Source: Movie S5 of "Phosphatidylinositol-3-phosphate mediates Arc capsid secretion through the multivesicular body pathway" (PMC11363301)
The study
The authors ask how Arc, a neuronal protein that can form virus-like capsids carrying RNA between cells, is handled inside cells before release. They express tagged Arc in cultured cells and film it together with markers of different membrane compartments.

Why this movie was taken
It is one of a set pairing Arc with different compartment markers. A live HEK293T cell (human cell line) co-expresses HaloArc (mouse Arc fused to HaloTag, labelled with 200 nM JF549 HaloTag ligand, magenta) and EGFP-Rab5 (early endosome marker, green). Overlap of the two colours appears whitish. Single panel, two-colour HILO (inclined light-sheet style) microscopy. The printed clock runs from 0 to 99 sec; the paper's text mentions 200 s acquisitions, so the clock is followed here. The scale bar is unlabelled; the related figure uses 5 µm, but this is not stated for the movie.

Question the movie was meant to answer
How are the HaloArc and Rab5 signals distributed relative to each other, and how does each behave over time?

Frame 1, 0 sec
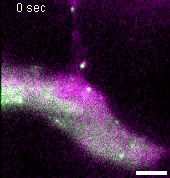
This HEK293T cell makes two proteins that start out in the cytosol and can each gather on membranes. Rab5 is a small GTPase: from other work, its GTP-bound form sits on the cytosolic face of early endosomes and drives their tethering and fusion, while its GDP-bound form is held soluble by GDI. Arc derives from a retrotransposon Gag protein; it self-assembles into capsid-like particles and binds membranes and endocytic proteins. The movie tests whether Arc associates with Rab5 endosomes before release, and whether the two then travel together, which is stronger evidence than overlap in one frame.

At the start, most of both proteins appears diffuse through the cell body, probably soluble protein plus out-of-focus structures, so overlap there says little. Their balance varies: Arc dominates a patch near the base of a thin process, mainly because Rab5 is sparse there, while Arc is only modestly higher than elsewhere. Rab5 is relatively stronger along the opposite edge. A few compact puncta stand out, and several carry both signals: one at the edge of the Arc-rich patch, one just beyond it and one farther along the process. The middle one is elongated, with nearly the same outline in both signals, so the two proteins share one structure or adjoining ones. Whether Arc lies on or inside these presumed endosomes cannot be resolved.

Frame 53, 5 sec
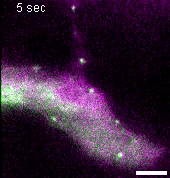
Rab5 and Arc stay together on the same presumed endosomes for these five seconds, and the endosomes mostly jiggle in place rather than travel. This persistence supports physical association better than the first frame could, especially for the punctum just beyond the Arc-rich patch. After holding still for about a second, that punctum creeps away from the cell body, by roughly 0.7 µm if the bar is 5 µm, with both signals moving together. Early endosomes driven by microtubule motors often run faster in other cells, so a tethered vesicle, a weak motor pull or bending of the process itself could explain this.

The punctum's elongated outline turns during the creep, and it turns the same way in both signals, which fits one tumbling endosome coated or filled with both proteins. The small offset between them keeps one direction while the outline turns, so it is more likely image registration than a separate Arc domain. Near the far end of the cell body, another punctum sharpens early and then carries both proteins, probably by moving into focus. The diffuse pools keep their uneven balance.

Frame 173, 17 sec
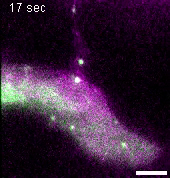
An endosome carrying both Rab5 and Arc now makes a directed run, with the two proteins moving as one unit. The punctum at the edge of the Arc-rich patch first wanders about 1 µm along the margin (if the bar is 5 µm), away from the process until 9 sec and then back. From 12 sec it advances along the margin to the base of the process, about 2.8 µm by 17 sec. That is roughly 0.6 µm/s, plausible for microtubule-motor transport, and the wandering before it suggests a loose tether or weak motor engagement. It dims as it sets off at 13 sec, then becomes the brightest punctum in both channels. Joint brightening suggests it rose into focus, though fusion with another endosome is possible.

The endosome near the cell's far end shifts about 1.7 µm inward, mostly before 13 sec, with Arc still on it. Another double-positive punctum appears at the opposite margin by 17 sec, probably from out of focus. The endosome beyond the patch makes no net progress, so its earlier outward creep now looks more like tethered wandering.

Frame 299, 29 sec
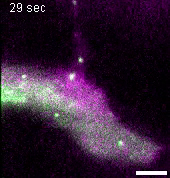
The Arc-carrying endosome that reached the base of the process now passes it without entering, then stalls. Its run continues along the margin until 21 sec, about 1.4 µm farther (if the bar is 5 µm) at a slowing 0.4 µm/s, and it then drifts partly back and hovers within about 1 µm, as if its motor had detached or it had become tethered. Its Rab5 and Arc signals fade together at 23 and 27 sec and recover together each time. That reversible, joint flicker favours movement in and out of focus and weakens the earlier fusion idea for its brightening.

Farther along the process, an endosome carrying both proteins holds nearly still until about 23 sec, then creeps outward by about 1 µm, possibly by slow transport or movement of the process itself. The one just outside the cell body edges about 0.6 µm outward by 22 sec, then stays put.

Elsewhere, one opposite-margin punctum vanishes by 19 sec, while its neighbour persists and still carries Arc in much the same proportion to Rab5 as other endosomes. Others show only briefly, near 20 and 29 sec, so the number visible underestimates the endosomes present.

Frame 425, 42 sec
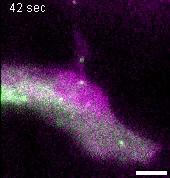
The endosome stalled near the base of the process stays parked and bright in both Rab5 and Arc until just after 38 sec, then fades where it sits in about half a second, both signals together, with no sideways path visible. A move out of the focal plane fits best, whether motor-driven or not; a run too fast to follow is also possible. About a second later several smaller double-positive puncta become clear deeper in the cell body, one just below the process base and two along the inner edge of the Arc-rich patch. Faint puncta already lay in the patch before the bright one vanished, so it need not have split to produce them, and the frames cannot link it to any of them. That these puncta also carry Arc suggests Arc is on several Rab5 endosomes here.

The endosome just outside the cell body stays tethered but dims to a faint ring by 42 sec, probably defocus rather than Rab5 or Arc release. The double-positive punctum at the opposite margin disappears by 35 sec, while the far-end endosome remains confined.

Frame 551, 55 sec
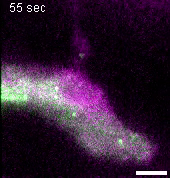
Arc-bearing Rab5 endosomes in the Arc-rich patch remain mobile but appear only intermittently. The punctum below the process base creeps along the margin until nearly 44 sec; a thin streak then spans from there into the patch, and a compact double-positive spot lies about 2.6 µm deeper (if the bar is 5 µm) at 44.4 sec before fading. If this is one endosome it moved at about 4 µm/s or more, fast but within the brief bursts reported for Rab5 endosomes in HeLa cells [PMC3167862]. A stretched tubular carrier, or two endosomes, could also explain it. The double-positive punctum near the margin at 48 to 51 sec, lost by 52 sec, may be another entering focus. Two close puncta with both signals lie at the patch's inner edge by 55 sec, but splitting was not seen.

The endosomes near the opposite margin, from about 45 sec, and at the far end look Rab5-dominated beside the others, yet Arc rises on them in a similar proportion to Rab5. Their Arc loading therefore looks alike rather than variable, although leakage of EGFP light into the Arc channel could add to that uniformity.

The dim endosome in the process creeps outward about 0.7 µm, mostly by 48 sec, as the more distal one drifts out of view. Their shared direction fits movement of the process itself as well as slow transport.

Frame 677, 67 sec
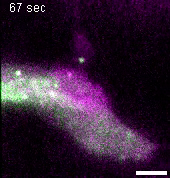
Motor-like transport resumes, with at least two Rab5 endosomes leaving resting sites after 61 sec. The clearest is the far-end endosome, confined until now. It runs inward for over 3 µm by 66 sec (if the bar is 5 µm), about 0.7 µm/s, and its Rab5 and Arc signals travel together until both fade from 64 sec; it is almost lost by 67. A neighbouring endosome at the margin does not run with it, and the cell outline barely shifts, so cell drift does not explain the run. Less certainly, a small punctum with both proteins goes from the inner edge of the Arc-rich patch toward the process base, nearly 3 µm by 65 sec, with gaps and a halt on the way, then stops. It looks relatively Arc-richer by 67 sec, which could reflect Rab5 loss but also the surrounding Arc pool.

The endosome in the process reverses, moving about 1.2 µm toward the cell body between 59 and 63 sec, then slightly back out. The Arc haze beside it does not follow, favouring its own movement. Both its signals recover strongly, supporting earlier defocus rather than protein release.

A bright double-positive endosome also appears along the upper margin, perhaps arriving from outside the imaged region.

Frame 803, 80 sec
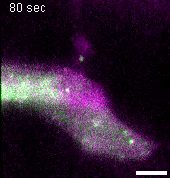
The far-end runner probably completes its journey, after which the Rab5 endosomes are again mostly held in place. A faint endosome close to where it was last seen brightens at 70 sec, moves about 1.8 µm farther inward between 69 and 72 sec (if the bar is 5 µm), at about 0.75 µm/s, and then parks. It carries both signals, and if it is the runner its whole trip was about 5 µm. The gap in visibility means identity is likely rather than certain.

The neighbour left behind at the far-end margin creeps inward by 0.7 to 0.8 µm by 72 sec, then stops. By 75 to 76 sec a brighter endosome lies about 1.7 µm closer to the cell tip. Both then stay put, probably tethered; fission could produce this pair, but no separation is seen, so entry into focus is simpler. All three show Arc in similar proportion to Rab5, so their loading does not clearly differ.

Strong double-positive puncta appear only briefly: at the upper margin at 78 sec and in the Arc-rich patch from about 79.6 sec. They show again that Arc and Rab5 coincide, but give no route or speed. The endosome in the process ends its back-and-forth and, from 69 sec, stays within about 0.2 µm, both signals still together.

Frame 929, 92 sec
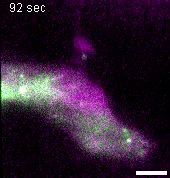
An endosome in the Arc-rich patch switches from near-rest to a fast run, carrying Rab5 and Arc together. The bright double-positive punctum there wanders less than 1 µm until 82.4 sec (if the bar is 5 µm). It then runs out of the patch into the neighbouring Rab5-rich part of the cell body, about 3.2 µm in 1.6 sec. At about 2 µm/s this fits a motor-driven run, and because both signals follow the same path at the same speed it is strong evidence that they share one carrier. It is lost against the Rab5-rich background after 84 sec, so its destination and any fusion are unknown. A dimmer double-positive punctum that had appeared beside it by 81 sec is seen deeper in the patch at 84 sec, and is lost or faint by 86 sec.

The endosome in the process leaves its resting spot after 84 sec, moving outward about 1 µm by 88 sec and then partly back, while the Arc haze beside it barely moves. Both its signals dim together into a faint ring, again suggesting defocus.

The far-end pair stays confined, the brighter one shifting only about 0.4 µm. At 92 sec a large double-positive punctum appears within the Rab5-rich region, by arrival or entry into focus.

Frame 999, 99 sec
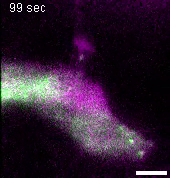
Arc stays with the Rab5 endosomes that can still be resolved to the end, and most of them are held in place. The exception is the large double-positive punctum in the Rab5-rich region, which probably moves about 1.6 µm toward the upper margin by 95 sec (if the bar is 5 µm). About 0.5 to 0.7 µm/s suits motor transport, but it is lost by 97 sec. The endosome in the process shifts back about 0.8 µm from 94 to 97 sec, and both its signals partly recover from the dim ring by 98 sec, supporting defocus rather than protein release. Beside it, a compact Arc swelling with almost no Rab5 is now much brighter than it was earlier, so Arc may be collecting there outside Rab5 membranes, or the process may be coming into focus.

At the far end, the brighter endosome barely moves while its partner fades. A double-positive punctum sharpens nearer the tip, probably entering focus.

The Arc-rich patch has persisted throughout, with Rab5 about half its level elsewhere and Arc only modestly higher. It is therefore mainly a place that excludes Rab5, such as the nucleus with endosomes passing above or below, or an overlapping cell with little EGFP-Rab5; locally bound Arc is also possible. No Arc release is visible.

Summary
Rab5, when active, marks the cytosolic face of early endosomes, while Arc can assemble into capsid-like particles and bind membranes. In this cell both proteins are mostly diffuse, but from 0 sec presumed early endosomes carry both. These endosomes alternate between confinement and probable motor-driven runs. One advances along the cell margin from 12 to 17 sec at about 0.6 µm/s (if the bar is 5 µm), carrying Rab5 and Arc together, passes the process base by 21 sec and stalls. It fades in place just after 38 sec, its destination unknown. The far-end endosome runs inward from 61 to 66 sec at about 0.7 µm/s and probably parks after about 5 µm. A third leaves the Arc-rich patch at 82.4 sec and runs 3.2 µm into the Rab5-rich region at about 2 µm/s. Both signals follow each run. Other apparent runs, near 44, 63–65 and 92–95 sec, are less certain. An endosome in the process wanders outward and back; its signals dim and recover together, which fits defocus better than protein release. A Rab5-poor, Arc-rich patch persists to 99 sec. No fusion, fission or Arc release is clearly seen. Speeds follow the printed clock and would halve if the recording lasted 200 s.

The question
The movie answers this partly. Every Rab5 punctum that could be followed for several seconds also shows Arc, in a broadly similar proportion, while much Arc lies outside Rab5 puncta, in the diffuse pool and the process. The frames between 12 and 17, 61 and 66, and 82 and 84 sec give the best evidence, because moving puncta keep both signals. The process endosome, still double-positive at 55, 80 and 99 sec, shows that the association lasts. Puncta that look mainly Rab5, as at 55 sec, carry Arc too. The main reservation is leakage of EGFP light into the Arc channel, which would itself give constant proportions and shared motion; this movie cannot exclude it. The companion Rab7 movie resolves puncta with Arc or marker strongly dominant; none this Arc-dominant is evident here, apart from the process haze. Diffuse overlap is uninformative. The movie cannot show whether Arc is inside or on endosomes, is assembled as capsids, or is later released.

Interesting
1. Arc haze in the process becomes a compact, Rab5-poor swelling by 80 sec and is brighter at 99 sec. Arc might be collecting in a membrane bulge or another compartment; a focus change or a neighbouring cell's protrusion could also explain it. Because Rab5 is nearly absent there, its Arc signal cannot be EGFP leakage. Confidence is high that it brightens, low about why. Volumetric imaging with a membrane marker and a soluble HaloTag control would test this.

2. The Arc-rich patch persists while endosomes cross it. Rab5 there is about half its level elsewhere and Arc only modestly higher, so it is mainly a Rab5-excluding region: perhaps the nucleus beneath or above the endosomes, an overlapping cell with little EGFP-Rab5, or bound Arc. Its persistence is clear, its cause uncertain. A nuclear stain, a cell-outline marker and photobleaching recovery would separate these.

3. Arc and Rab5 keep a similar proportion on process, margin and far-end endosomes. This could mean uniform Arc loading, for example Arc recruited in step with membrane area, or optical leakage. Confidence is moderate for the pattern, low for the cause. Cells with EGFP-Rab5 but no HaloTag ligand, and swapped tags, would decide it.

